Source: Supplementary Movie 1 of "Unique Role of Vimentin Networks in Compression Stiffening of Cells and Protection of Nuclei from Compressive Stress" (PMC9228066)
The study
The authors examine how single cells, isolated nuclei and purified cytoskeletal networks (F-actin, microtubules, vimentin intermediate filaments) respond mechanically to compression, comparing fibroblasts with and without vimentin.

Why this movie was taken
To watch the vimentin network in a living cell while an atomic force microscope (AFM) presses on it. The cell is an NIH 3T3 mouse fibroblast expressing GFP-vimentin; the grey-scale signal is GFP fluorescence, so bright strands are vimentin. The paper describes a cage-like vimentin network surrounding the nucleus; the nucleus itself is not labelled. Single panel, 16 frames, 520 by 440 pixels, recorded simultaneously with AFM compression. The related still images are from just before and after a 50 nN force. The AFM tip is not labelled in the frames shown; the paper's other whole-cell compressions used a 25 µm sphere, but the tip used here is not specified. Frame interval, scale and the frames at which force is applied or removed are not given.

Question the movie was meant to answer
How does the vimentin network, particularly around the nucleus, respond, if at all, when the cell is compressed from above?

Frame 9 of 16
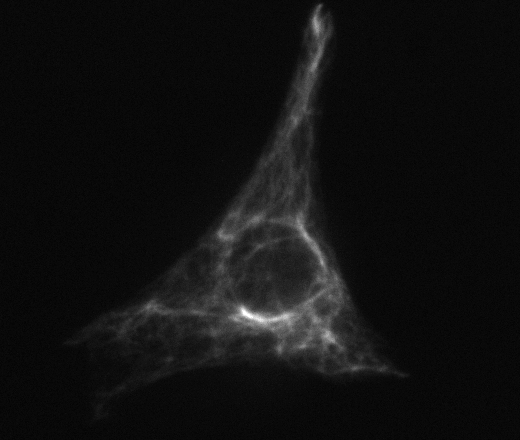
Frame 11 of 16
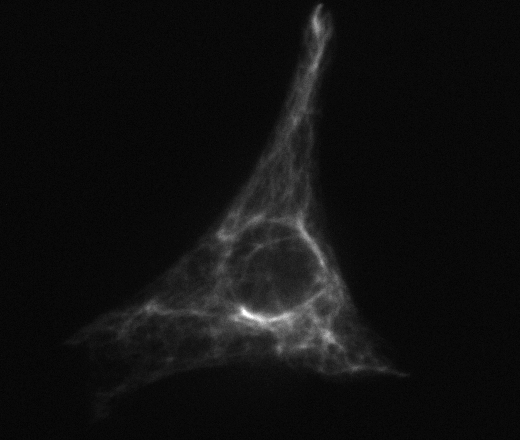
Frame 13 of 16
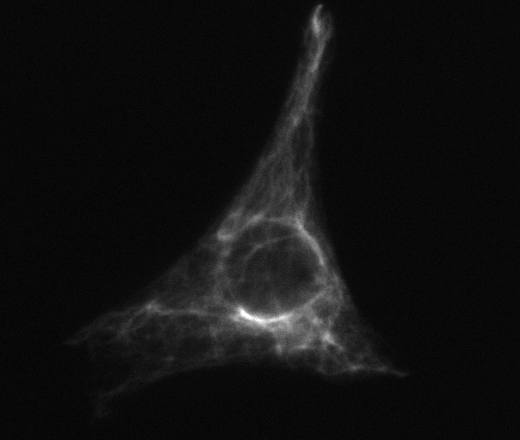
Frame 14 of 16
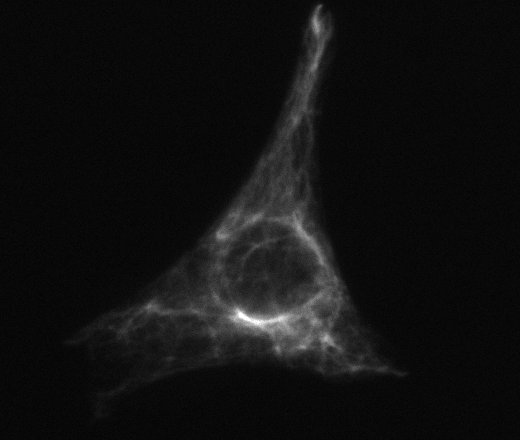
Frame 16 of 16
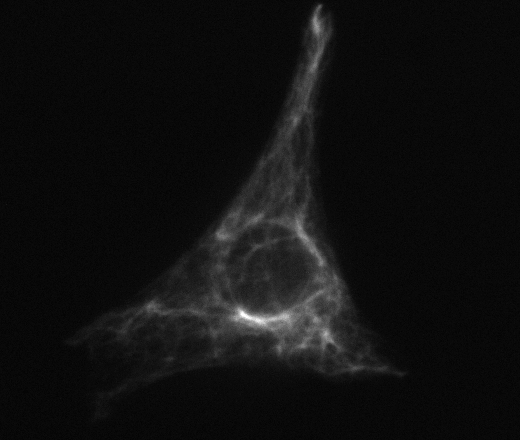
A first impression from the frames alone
The response has two phases: roughly symmetric spreading, then a slide toward the thinly lined side. Seen in the frames: at frame 13 the flank bundle bows outward and the opposite flank also moves out. At frames 14-15 the flank bundle gives back most of its bowing while the thin flank, the arching strand and the thick bundle all move the same way. Inference: the nucleus first spreads against the whole cage and then escapes toward the side with least vimentin, so an uneven cage could convert a vertical load into a directed nuclear shift. An off-centre or laterally drifting cantilever tip would give the same picture.

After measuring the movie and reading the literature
Pressed cell's vimentin cage spreads and shifts sideways
In the one cell filmed, pressing with an AFM probe widens the vimentin cage around the nucleus slightly while moving it to one side; in the single frame after the press the widening is gone but about half the sideways shift is still there, and the shift does not point to the side with least vimentin.

This rests on one cell, one press and one frame afterwards. The test that would settle the cause, pressing at known offsets with the tip recorded, cannot be run here, and the paper has no second movie.

The cell is quiet until frame 11 apart from a creep of about 0.5 px. Light changes at frame 12 and the cage deforms at 13-15. Structures far from the nucleus do not follow, and planted slides and spreads were recovered within 0.2 px without cross-talk.

The first reader saw symmetric spreading at 13 and a slide at 14-15. The pieces are there: the flank bundle bows by up to 1.4 px and loses most of it, while the arch, west wall and thick bundle move 3-5 px left. The two-phase order is not established. Relative to the frames just before, translation already exceeds spread at frame 13, and spread more than doubles by 14; relative to frame 1 they are equal at 13.

At frame 16 cage brightness is back. Spread is gone (0.03±0.14 px) but a leftward shift of 0.95-1.47 px remains, depending on baseline, with 107 of 127 patches left of their old place. Frame 15 minus 16 is outward in 80 of 86 rim patches, though part of the slide recovers too. The flank's lost bowing may therefore be spread hidden by a whole-cage shift.

Does the cage escape toward its thinnest side? In this cell the test came out against: least vimentin lies upward, the slide points left, about 95 degrees apart, and outward motion does not correlate with vimentin across 12 sectors. Twelve neighbouring sectors are few, and the left rim is thin by peak intensity, so this narrows the idea rather than excluding it.

Displacements converge 35-60 px right of the cage centre, and the right half fans at 13 and 14, as under an off-centre probe. Against this, the fan is not significant at 15, the brightness cue is confined to frame 12, and pinning at the nearby cell edge would look similar. Cause is inference.

The paper mentions cage deformation in the movie but says its stills show no visible change; all five figures were viewed and none gives displacement. The nearest paper opened shows 3T3 nuclei widening by several per cent under AFM without moving. What is left is a partly retained sideways shift, seen once and possibly caused by the probe.

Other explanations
A. Escape toward the side with least vimentin (about 8%). Test run: the least-vimentin direction is 97-103 deg (up in the image), the slide points 188-197 deg (left), about 95 deg apart at frames 13-15. Across 12 sectors, outward motion does not correlate with mean vimentin (Spearman -0.39, -0.12, 0.07 at frames 13, 14, 15; p 0.21, 0.71, 0.83). The sign at 13 is the predicted one, and 12 neighbouring sectors give low power. In the rival's favour: by peak intensity the left rim (56) is nearly as thin as the thinnest sector (53 at 60-90 deg) and moves most. Against: the lower-left sectors with about twice the vimentin move outward 2.3-2.4 px, and 60-90 deg not at all. 2D widefield intensity is only a proxy for cage strength.
B. Pinning or crowding at the right cell edge, about 20 px from the cage, with room only on the left (about 20%; may combine with off-centre pressing). Explains the fitted origin; does not predict the frame-12 brightening on the right.
C. Focus or optical artefact (under 5%): far structures static, shift present at 16 after brightness has returned.
D. Stage drift (under 1%): static periphery.
E. Spontaneous nuclear movement (a few per cent): pre-load creep is about 0.05 px per frame in the opposite direction.

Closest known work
Nearest: PMC4759536 (opened; Introduction and first Results sections read). AFM on NIH 3T3 nuclei with time-lapse confocal: area expands 6.7% at 10 nN and 9.4% at 20 nN, mostly along the short axis, and stationary nucleoli show the nucleus does not move. Same: fast widening under AFM in 3T3 cells; the spread here (about 2.6% linear, so about 5% in area, inferred) is of ordinary size. Differs: vimentin is imaged here, the cage shifts, and the shift partly remains.
PMC6453879 (opened by keyword): AFM indentation of 3T3 is non-axisymmetric, following actin-cap fibres; no vimentin and no net nuclear shift in the passages read.
PMC5784156 (opened by keyword): side-view AFM of cytoplasm then nucleus compression; vertical, not lateral.
PMC13558057 (opened by keyword): nucleus escapes a keratin cage in stretched epithelia; slow and apical, unlike here where cage and nuclear outline move together.
PMC9228066 (source).
Left as new: only the spread/residual-shift split of a vimentin cage in this one cell. Nothing found tying shift direction to vimentin asymmetry, in 9 searches of open titles and abstracts.

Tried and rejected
Whole-region phase correlation mixes static and moving structures and was insensitive; replaced by flow, radial peaks and patches, which agree on the leftward shift and its residue. Cantilever outline from background light: not found. Tip from the warped brightness minimum: moves from (301, 273) at 13 to about (257, 272) at 14-15, so rejected as a tip marker. Fan test at frame 15: not significant. My earlier statement that left is clearly not a thin side was too strong: by peak intensity it is nearly the thinnest. Matching the figure stills to frames numerically: figure files are not in the sandbox.

